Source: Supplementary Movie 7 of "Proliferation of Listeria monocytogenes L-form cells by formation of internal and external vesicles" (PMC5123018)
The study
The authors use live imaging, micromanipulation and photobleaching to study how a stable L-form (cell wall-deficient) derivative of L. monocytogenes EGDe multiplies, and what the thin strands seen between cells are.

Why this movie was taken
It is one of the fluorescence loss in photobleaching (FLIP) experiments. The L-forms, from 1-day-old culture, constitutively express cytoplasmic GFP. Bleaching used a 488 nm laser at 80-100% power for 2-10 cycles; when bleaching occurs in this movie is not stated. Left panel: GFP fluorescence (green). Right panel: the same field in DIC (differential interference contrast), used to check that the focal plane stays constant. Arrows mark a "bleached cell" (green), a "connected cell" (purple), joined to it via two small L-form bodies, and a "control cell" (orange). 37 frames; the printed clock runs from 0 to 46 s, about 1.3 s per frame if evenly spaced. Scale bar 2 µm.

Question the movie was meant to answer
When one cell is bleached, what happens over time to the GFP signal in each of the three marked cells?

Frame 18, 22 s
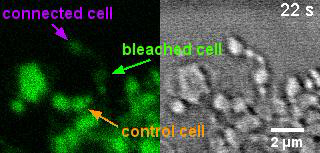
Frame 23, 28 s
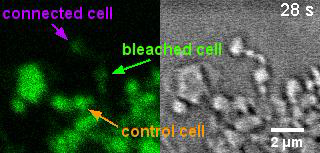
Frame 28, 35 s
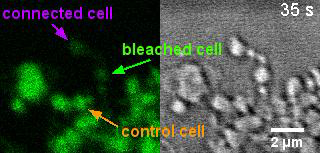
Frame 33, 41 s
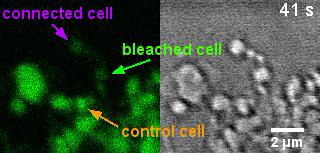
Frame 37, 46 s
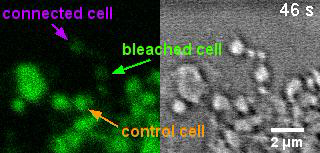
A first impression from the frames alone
A body touching the target keeps its GFP, so open and closed links may coexist in one chain. The small far-side body stays visible while the target darkens, is brighter than the target from about 19 s, and appears as a separate spot with a dim gap between the two at 31 to 33 s. The connected cell is farther away yet drains. If this body is attached, its junction is probably sealed or much tighter than the others, which could be a step toward separation of a progeny unit. It is small, partly out of focus and tilts, and could instead belong to a neighbouring cell.

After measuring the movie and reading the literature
One bead stays bright beside a drained cell
In one movie, when one cell in a chain of wall-less Listeria was bleached, its neighbour and the two beads leading to that neighbour lost about two thirds of their green protein, but one tiny bead on the other side did not, so that bead is either closed off from the bleached cell or not joined to it at all.

First, what could not be tested: whether the bead is joined to the bleached cell. That needs a membrane stain in 3D. Everything below rests on one bead in one movie, with no other FLIP movie supplied.

Wall-less Listeria grow as cells and beads on membrane tubes, and the source paper uses this movie to show GFP flowing along such a chain. The first reader noticed a bead beyond the bleached cell that did not drain.

Seen: the bead is a distinct spot in GFP and DIC, about 0.8 µm from the target centre. During bleaching the target fell from 163 to 34 units while the bead went from 49 to 53. In 30 of 30 later frames the bead stood above the target relative to its own start, for all three assumed sizes. In the same movie two of two near-side beads and the connected cell drained to about a third, while the control cell stayed near 1. Simulated draining beads are recovered as drained.

Limits: the bead's claimed excess over the target is transient and depends partly on its assumed size. Its brightness wanders by about 30%, rising at frames 16-20 and falling later. Focus alone is unlikely to hide draining: an in-step bead would have needed a prebleach brightness two to four times the highest measured.

Inferred: that a neck exists and is closed or tight. The exchange rate is about zero over the movie against 0.126/s for the connected cell, but the bleaching frames alone allow up to 0.044/s, and the late fall fits 0.028/s. A slow leak is therefore possible and 'sealed' is too strong. Attachment evidence is poor: co-movement with the target is weak, a neighbour gives a correlation of similar size with opposite sign, and the arc-like motion I first counted was partly a product of fit limits. I put an attached, tight-necked bead at 50% and an unattached one at 40%.

The paper neither mentions nor plots this bead: Supplementary Fig. 7 has three traces. It does report exchange 'in some cases', one recovering cell of eleven, and a model in which evaginations pinch off, so closed links are expected. The nearest outside result I opened is Anabaena, where one filament can hold communicating and noncommunicating cells. Bead strings that fragment are known in wall-less Gram-positive cells. My limited searches found no report of open and closed links in one L-form chain. What remains new is a single possible example, worth a stain and a direct bleach of the bead, not a conclusion about L-forms.

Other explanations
1) The body touches or overlaps the target but is not joined (separate vesicle or tip of a neighbour): about 40%. FOR: it borders the dense field, no neck is resolved, co-movement is weak. AGAINST: it stays close to the target throughout, which a body stuck beside it would also do. The GFP traces cannot separate this from the best explanation.
2) The body is attached and refilled from the field below: about 5%. FOR: haze at y 95-110. AGAINST: no visible strand; the target's plateau near 0.35 shows no large reservoir open to it through the body, so the target-side neck would still be tight.
3) Focus, motion or overlap artefact, the body really in step: about 4%. FOR: its brightness wanders by about 30% and rises at frames 16-20. AGAINST: 30 of 30 frames, 12 fit variants, planted test, and the implied prebleach brightness.
4) Immobile GFP or autofluorescence: about 1%; untested.

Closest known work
PMC5123018 (source, opened): same movie; GFP exchange through strands 'in some cases' and a pinch-off model; no closed link within one chain is shown.
PMC7845620 (opened), the nearest outside the source: calcein FRAP in Anabaena; 10 of 20 tested filaments had one communicating and one noncommunicating cell. Same: open and closed partners in one chain. Different: walled cells, protein septal junctions, a small dye, nitrogen control.
PMC10963365 (opened): wall-less Gram-positive cells make strings of beads joined by tethers that later fragment; the passages read report no photobleaching of links.
PMC3368840 (opened, keyword search only): Listeria L-form internal vesicles; no match for FRAP, bleach, connected or strand.
PMC3603455 (abstract only): review of L-form tubulation and fission.
Left as new: only a single possible L-form example, with attachment untested.

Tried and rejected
Fixed aperture as the main measure: rejected, the body swings out of it. Target tail spill as the source of the body's light: rejected, it would fall with the target. Arc-like motion as evidence of attachment: withdrawn after a rerun with wide bounds. Co-motion as proof of attachment: too weak, and a neighbour gives a correlation of similar size. 'An in-step body would have been brighter than the target': narrowed, true for 2 of 3 widths. DIC contrast as the cause of the late fall: no correlation (rho 0.07, p 0.77), a weak focus measure; body y position correlates with it for 1 of 3 widths (r 0.48, p 0.03). The late fall as a true leak: left open. The rise at frames 16-20 was not taken as refilling.

